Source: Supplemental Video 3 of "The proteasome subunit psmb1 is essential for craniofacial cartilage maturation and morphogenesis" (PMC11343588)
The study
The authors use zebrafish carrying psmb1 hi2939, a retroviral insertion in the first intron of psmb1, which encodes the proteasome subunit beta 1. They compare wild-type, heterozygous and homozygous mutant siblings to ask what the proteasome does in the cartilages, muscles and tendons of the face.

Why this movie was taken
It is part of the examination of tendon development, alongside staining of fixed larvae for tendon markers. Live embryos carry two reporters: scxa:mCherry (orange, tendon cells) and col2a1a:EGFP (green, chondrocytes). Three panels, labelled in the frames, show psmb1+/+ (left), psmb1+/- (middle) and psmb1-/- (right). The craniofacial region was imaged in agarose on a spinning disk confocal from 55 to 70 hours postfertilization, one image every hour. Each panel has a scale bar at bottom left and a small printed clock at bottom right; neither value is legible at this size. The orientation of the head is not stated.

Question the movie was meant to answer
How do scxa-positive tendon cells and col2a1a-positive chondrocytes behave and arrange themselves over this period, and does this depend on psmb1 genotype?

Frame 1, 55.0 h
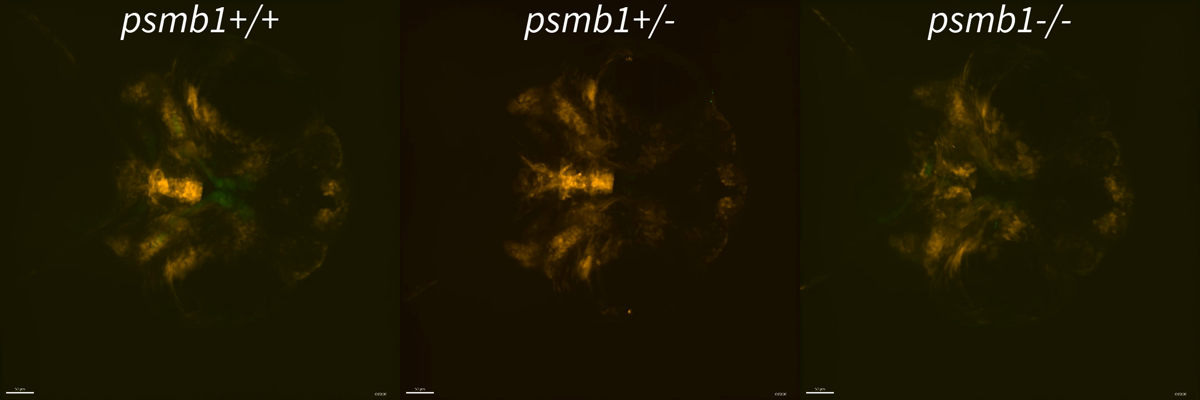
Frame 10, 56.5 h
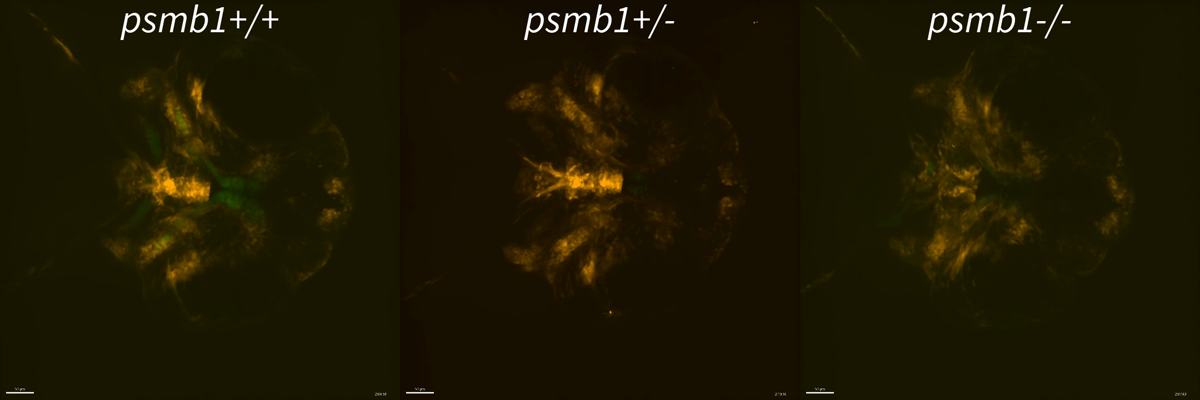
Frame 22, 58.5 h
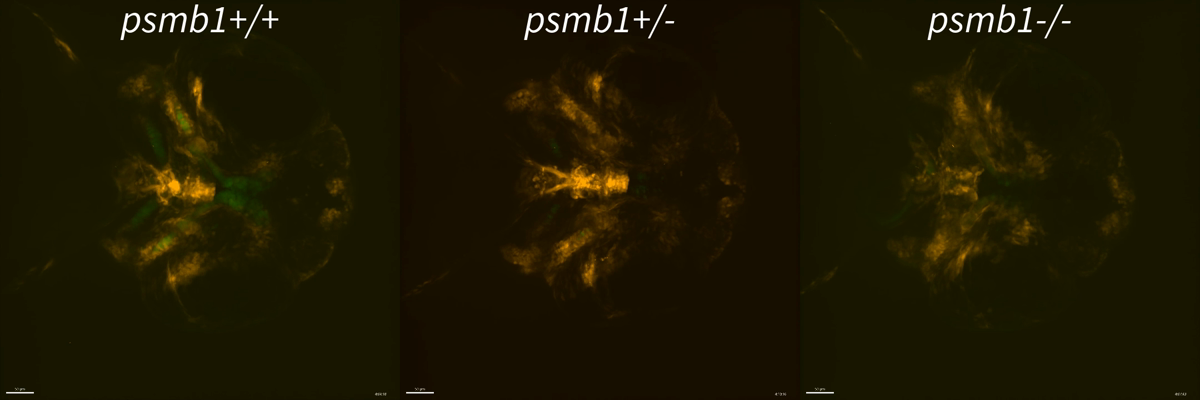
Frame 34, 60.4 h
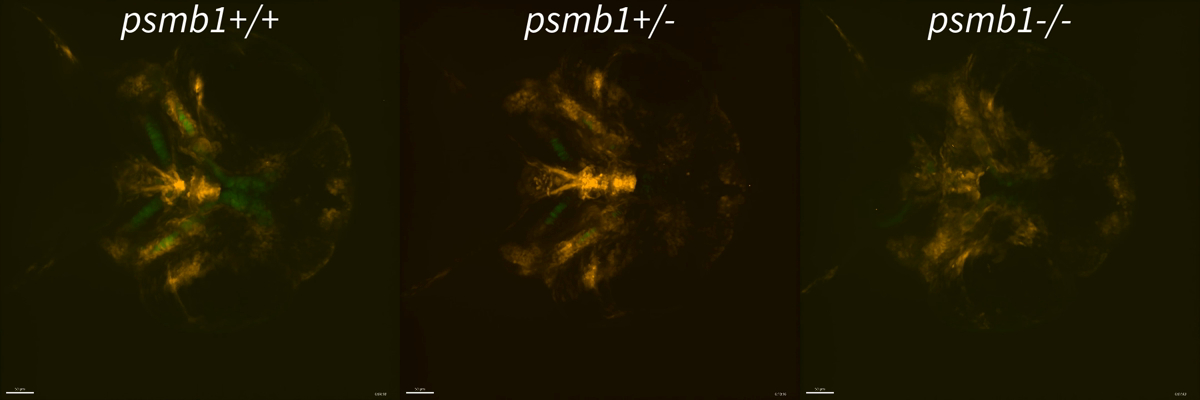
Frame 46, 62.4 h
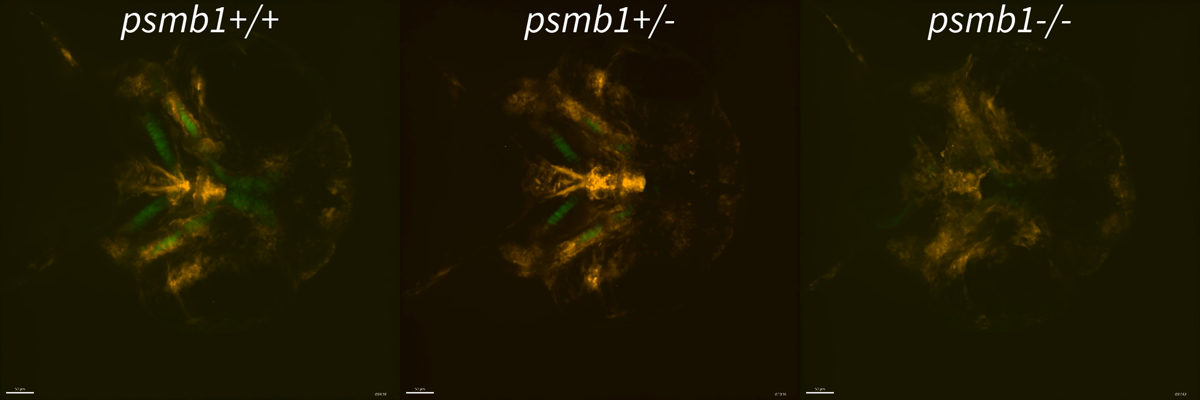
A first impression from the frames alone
Left-right gathering of midline tendon cells is separable from forward extension. Seen: the mutant's two midline patches close and merge into one narrow, ragged cluster, yet it moves forward only about a quarter as far as the sibling tip, with no fork, no distinct segments and no bright flanking rods. Established: convergence and extension are often coupled in elongating tissues. Inference: midline gathering may need neither bright col2a1a-positive rods nor full proteasome capacity, whereas extension does need one of them or tissue that depends on them. A long general delay could also separate the two events.

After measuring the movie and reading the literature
Mutant jaw tendon cells meet late, barely advance
In the one proteasome-mutant fish filmed with tendon markers, two clumps of tendon cells still come together at the throat midline, hours late, but move forward only about a quarter as far as in siblings; late joining is an ordinary early step, and the very weak advance did not recur in the two other mutants filmed.

Limits first. The claim rests on one scxa mutant (1 of 1). A younger wild type, an older mutant and a second scxa mutant are needed and not available. Strongly reduced advance is seen in 1 of 3 mutants across the paper's movies.

Beneath the zebrafish lower jaw, tendon precursors gather at the midline, condense where muscles meet and form tendons as the jaw grows. The first reader saw gathering without advance in the psmb1 mutant and proposed that the two are separable.

The observation holds in this fish. Two patches move inward from both sides and largely merge by about 62-65 h, and their outer width falls from 30 to 17 px. The front advances 17 px against 56 and 67 px, which drift does not explain. The merge is not clean: the valley partly returns in some windows while the cluster dims and becomes speckled.

The interpretation is weaker. In the wild type the block is mainly carried forward (rear edge +44 px) and lengthens 1.24x, against 1.16x in the mutant; the het, at 1.6x, does not fit this. Missing col2a1a glow is not missing cartilage: rods are visible in the Movie 1 mutant, and Figure 1C shows Col2a1 protein at 72 hpf. In the other two mutants joining is also late, but advance is not cut to a quarter. Meckel's peak moves 32 px against 54 and 39, and a midline muscle patch moves 18 px by its median against 21 in wild type.

Late gathering has a simple reading. McGurk and colleagues (PMC5739505, opened) filmed control scxa cells converging at 51-57 hpf, with elongated tendons by 70 hpf, so gathering normally comes first. A simple delay is not enough, however. No 5-h sibling window is as slow as the mutant (1.51 and 3.29 px/h against 0.77 early and 1.11 late), and the mutant jaw is still very reduced at 4 dpf. I therefore favour late gathering plus a lasting outgrowth defect, about 60%. That outgrowth carries the block is inference; no cause was tested.

The source paper says tendon cells are specified but coalesce poorly. Figure 5D shows sparse midline scxa and does not confirm a merged block. What is left as new is small: in one mutant, midline arrival was late but not lost.

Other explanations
1. True genetic separation of gathering from advance (about 15%). For: they diverge in this fish. Against: 1 of 3 mutants only; gathering is itself late; in Movies 1 and 2 mutants both join and advance. The link to absent rods fails: sox10+ rods are present in Movie 1, and Col2a1 protein is present in mutant cartilage at 72 hpf. Proteasome function is reduced, not absent: the supplement legend supplied with the task says full-length psmb1 transcript is made, and psmb1 is maternally deposited.

2. Pure delay (about 12%). For: gathering precedes elongation normally. Against: sibling speed floor, 4 dpf jaw, and the paper's 1-2 h at 55 hpf.

3. Apparent merging from fading, debris, cell loss or head tilt in projection (about 8%). For: dimming, speckles, and late return of the valley. Against: both sides move inward from the first bright frames. No depth data, so tilt is untested.

4. Weak but coupled narrowing and lengthening (about 5%): width falls while length rises 1.16x.

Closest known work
PMC5739505 (McGurk 2017), opened: live scxa:mCherry; controls converge 51-57 hpf, then condense, with elongated sternohyoideus tendons by 70 hpf. With cyp26b1 loss tenoblasts migrate slowly and fail to condense, and mesenchymal tenoblasts sit in the midline. The mandibulohyoid junction can form despite deformed basihyal and ceratohyal. Same: midline arrival distinct from later condensation, slow arrival in a mutant. Different: another gene, no comparison with forward displacement in the passages read. Left as new: late but completed merging in one psmb1 mutant.

PMC11343588 (source), opened: coalescence reduced; merging not mentioned in passages read.

PMC12912267, opened by keyword only: later facial tendons and ligaments; no early convergence in the passages found.

PMC4207671, PMC6662971, PMC10445799: search results only, not opened.

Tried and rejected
My first draft said Movie 2 shows 'little advance'; measurement did not support this. From frame 2 to 80 the upper mutant muscle patch advances 12, 18 and 29 px (rear, median, front) against 22, 21 and 18 px in WT. That segmentation is usable for WT and mutant upper patches only; it jumps to other muscles in the het, lower patches and mutant frame 98. Mutant contrast is low early, and part of the front gain may be muscle brightening.
Movie 1: Meckel's midline peak advances 32 px (mutant), 54 (WT), 39 (het); the ceratohyal peak 22, 44, 22. The mutant equals the het in the last, against both strong loss here and the paper's 'completely lost', though a peak is not a rod length.
Drift as the cause: rejected. A 50 px het face shift is a failed fit. Patch tracking underestimates tip advance (+29 to +34 px against +56 to +67). Area above threshold is confounded by fading. Muscle-gap detection failed in early mutant frames and gave a spurious closed value for the het at frame 2 and open at 63 after closed at 56. First script failed.

